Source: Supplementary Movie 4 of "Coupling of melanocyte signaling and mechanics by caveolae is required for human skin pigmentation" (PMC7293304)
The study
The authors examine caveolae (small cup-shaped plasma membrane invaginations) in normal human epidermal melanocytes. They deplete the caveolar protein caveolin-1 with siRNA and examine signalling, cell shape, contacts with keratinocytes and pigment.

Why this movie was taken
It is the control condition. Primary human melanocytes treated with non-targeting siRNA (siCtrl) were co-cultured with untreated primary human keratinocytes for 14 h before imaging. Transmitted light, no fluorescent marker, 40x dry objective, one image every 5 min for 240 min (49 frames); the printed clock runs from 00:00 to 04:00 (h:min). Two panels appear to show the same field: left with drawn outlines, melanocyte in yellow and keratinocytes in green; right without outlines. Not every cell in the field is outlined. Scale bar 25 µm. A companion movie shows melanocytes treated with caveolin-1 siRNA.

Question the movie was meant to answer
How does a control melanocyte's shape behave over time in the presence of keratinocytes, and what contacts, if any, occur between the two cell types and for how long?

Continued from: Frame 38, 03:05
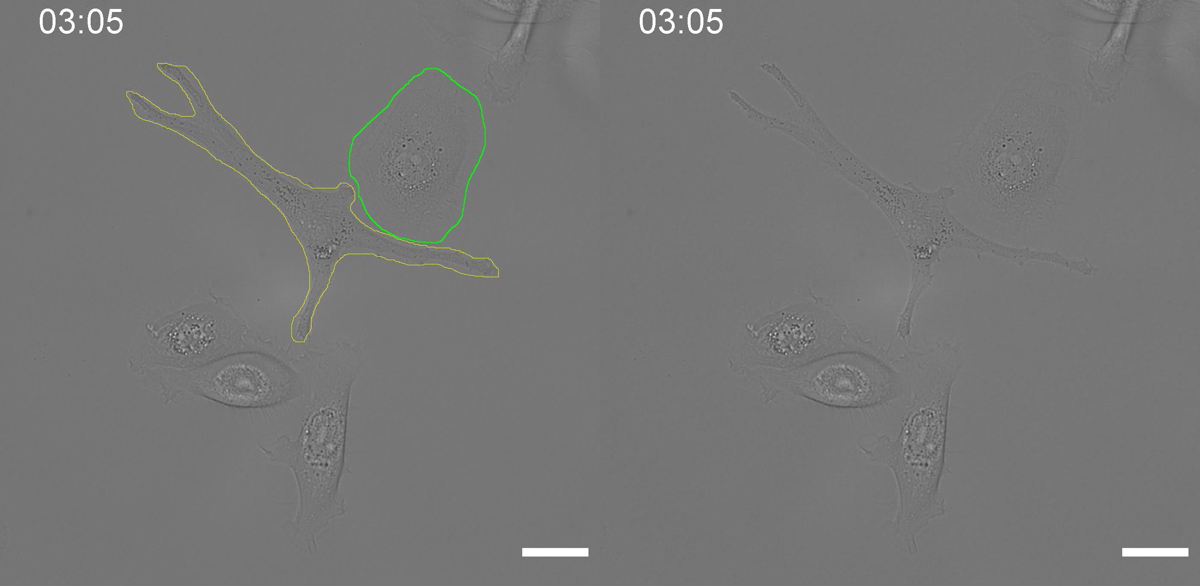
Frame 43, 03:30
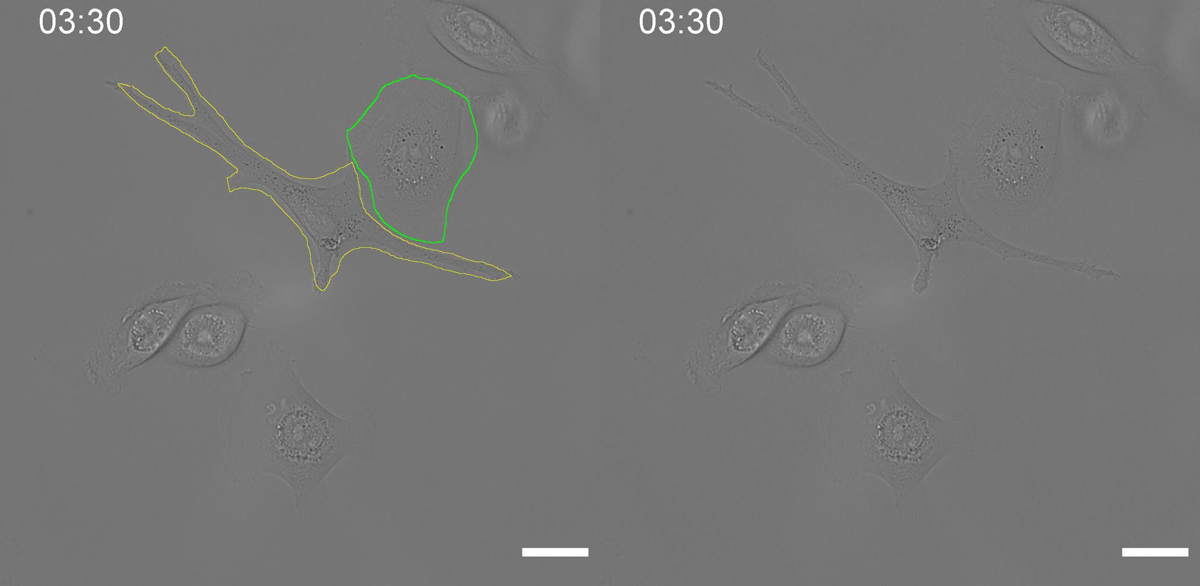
The melanocyte gives up its regrown dendrite while rebuilding its border with the upper keratinocyte. The dendrite loses about 17 µm, mostly by 03:20, then slows to a short stump. Fine fibres trail from its tip toward a lower keratinocyte's lamella until about 03:15, probably retraction fibres from the lost contact. This gradual shortening at about 1 µm/min differs from the earlier recoil and suggests weak tip adhesion with steady actomyosin contraction. The lower keratinocytes also move off, and no contact is visible there by 03:25.

The flank hook sharpens into a corner and climbs about 8 µm along the upper keratinocyte, as the bay between it and the short process fills in. The two contacts merge into a nearly continuous border of roughly 45–50 µm, so the hook was probably a precursor to broader lamellar spreading. Along the short process, however, only that keratinocyte's thin fringe lies close, with its thick margin about 14 µm away, so adhesion remains unproven.

The short process and both forked prongs gain about 5 µm each and taper, while a small new protrusion appears on the opposite flank by 03:25. Granules remain central.

Below, the joined keratinocytes tighten into a sharply bordered pair and turn about 35°. The former partner pulls in its long end and broadens.

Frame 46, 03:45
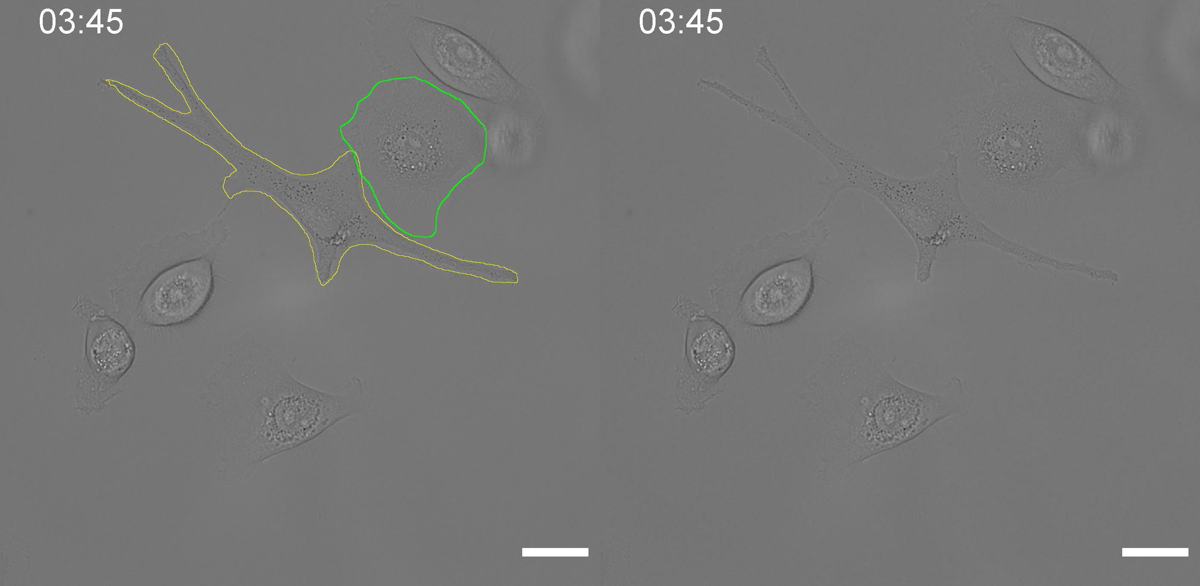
The melanocyte keeps its flank contact with the upper keratinocyte while that cell draws away from the long arm, and another keratinocyte starts a contact on the opposite flank. The joined keratinocytes below round apart, with a gap between their bodies by 03:40. The one nearer the melanocyte then travels about 20 µm, fastest after 03:40, behind a ragged lamella. By 03:45 a fine strand runs between that lamella and the melanocyte's small flank protrusion, which has grown into a hooked lobe. Both cells therefore reach into the gap, probably by actin-driven protrusion, but one frame cannot show whether the contact lasts.

The melanocyte's corner climbs another 4–5 µm along the upper keratinocyte, with slight overlap suggested there from 03:40. That keratinocyte's nucleus moves about 3–4 µm away from the arm and its thick margin retreats to about 20 µm from it. It leaves a fan of fine radial lines, probably retraction fibres or ridges in a very thin sheet, which fade before the arm. The drawn outlines still lie together for about 45 µm, but along the arm that apposition is now doubtful. A further neighbour presses against this keratinocyte's far side, and could help reshape it.

The short process becomes blunt with little growth. The dendrite stump barely changes, so its retraction has nearly stopped. Granules remain central.

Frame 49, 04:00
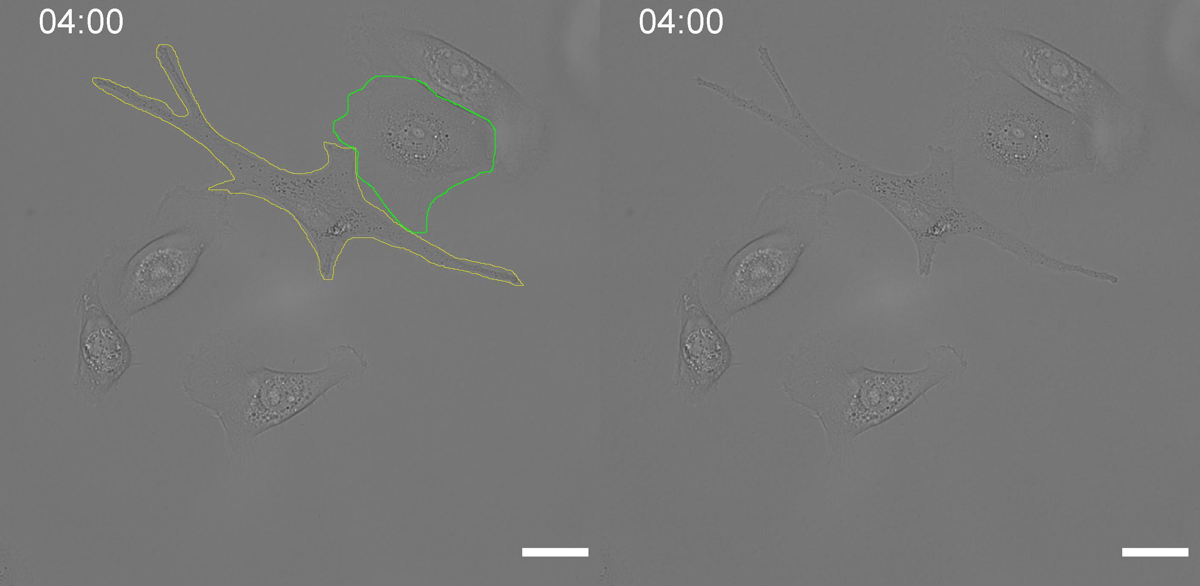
The melanocyte ends the movie holding the upper keratinocyte mainly at its flank, with a second contact still forming opposite. On the free flank, its hooked lobe sharpens into a spike about 6 µm longer, mostly after 03:50. The strand beside the spike belongs to the melanocyte and ends in a dark tip, falling a few micrometres short of the approaching keratinocyte at 03:50. That cell then moves closer, about 10 µm in all, and by 04:00 its broad, thin lamella reaches the spike. The encounter spans about 15 min but is probably intermittent at first, and firm attachment is unproven.

Against the upper keratinocyte, the melanocyte's pointed corner becomes a squared lobe spreading about 10 µm sideways beneath that cell's outward bulge. The keratinocyte's nucleus retreats another 4 µm from the long arm, beneath a newcomer on its far side. Only its faint, radially lined fringe now faces the arm, so the roughly 40 µm drawn border overstates visible contact there. The lateral forked prong gains about 5 µm, while the short process tapers and the stump narrows. Granules remain central.

Over four hours, this control cell kept meeting the upper keratinocyte through changing sites, lost its long-dendrite contact by 00:55, regained lower contact only briefly, and remained dendritic by replacing protrusions. No pigment transfer was discernible.

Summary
The melanocyte stays dendritic by continually replacing protrusions, probably through actin-driven tip growth, microtubule support and actomyosin contraction. It begins with a forked process, a short process beside the upper keratinocyte and a roughly 100 µm dendrite crossing the lower one. That dendrite's shaft becomes two- to threefold more refractile by 00:30, its foot narrows, and it recoils about 60 µm between 00:50 and 00:55, ending the overlap and its apposition to a compact neighbour. The forked prongs and short process then extend, especially from 01:15 to 01:45. The stump regrows, touches lower keratinocyte lamellae from about 02:35 to 02:50, then shortens again by 03:30.

The short process first probes inside the upper keratinocyte's margin with a 12 µm finger at 00:35, withdraws to a thin tether, re-extends by 01:00 and becomes a long arm along that cell. Their apposed edge grows from about 15 µm at 01:15 to 40 µm at 02:35, then falls to 20–25 µm near 03:00. Flank protrusion fills the bay by 03:30, but the keratinocyte's thick margin later draws back about 20 µm from the arm. A migrating keratinocyte meets a new flank spike from 03:45. Keratinocytes meanwhile spread, rotate and separate, so both cell types shape the contacts. Granules remain mostly central.

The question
The movie answers this partly. Shape behaviour is clear for this one cell: it remains polarised and dendritic while individual processes grow, retract and change position (00:00, 00:45, 01:45, 03:05, 04:00). It meets the upper keratinocyte by 00:15–00:20, keeps only a fine strand across a gap of up to 5 µm at 00:45–00:55, and is visibly apposed from 01:00 to 04:00, at least 3 h, although late contact is clear mainly at the flank and doubtful along the arm. Overlap with the lower keratinocyte lasts about 50 min on screen and ends by 00:55; the regrown dendrite's contact lasts about 15–20 min; the final encounter spans at least 15 min and may be intermittent. Contacts present at the start or end have unknown total durations. Transmitted light cannot establish adhesion, junctions or pigment transfer, and no caveolin-1 effect can be inferred without the companion movie.

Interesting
1. The same pole retracts in two ways: abrupt recoil at 00:50–00:55, after about 30 min as a bright, rounded shaft, then gradual shortening at about 1 µm/min at 03:05–03:20. The first may reflect adhesion failure under tension, the second steady contraction with weak anchorage. Confidence is moderate. Laser cutting, traction microscopy, labelled adhesions and myosin inhibition could test this.

2. Growth at other poles follows loss of the long dendrite: both forked prongs and the short process gain about 12–15 µm during 01:15–01:45. Recovered membrane, cytoskeletal material or altered tension might be redistributed, but coincidence is possible, so confidence is low. Severing single dendrites in many cells while imaging membrane tension, actin and microtubules would test it.

3. The coarse granule cluster stays near the nucleus while processes extend. Process growth may not require moving this cluster, although small melanosomes could travel unseen. I am confident about its position, not its identity. Melanosome labelling with fast imaging, plus keratinocyte uptake assays, could resolve this.

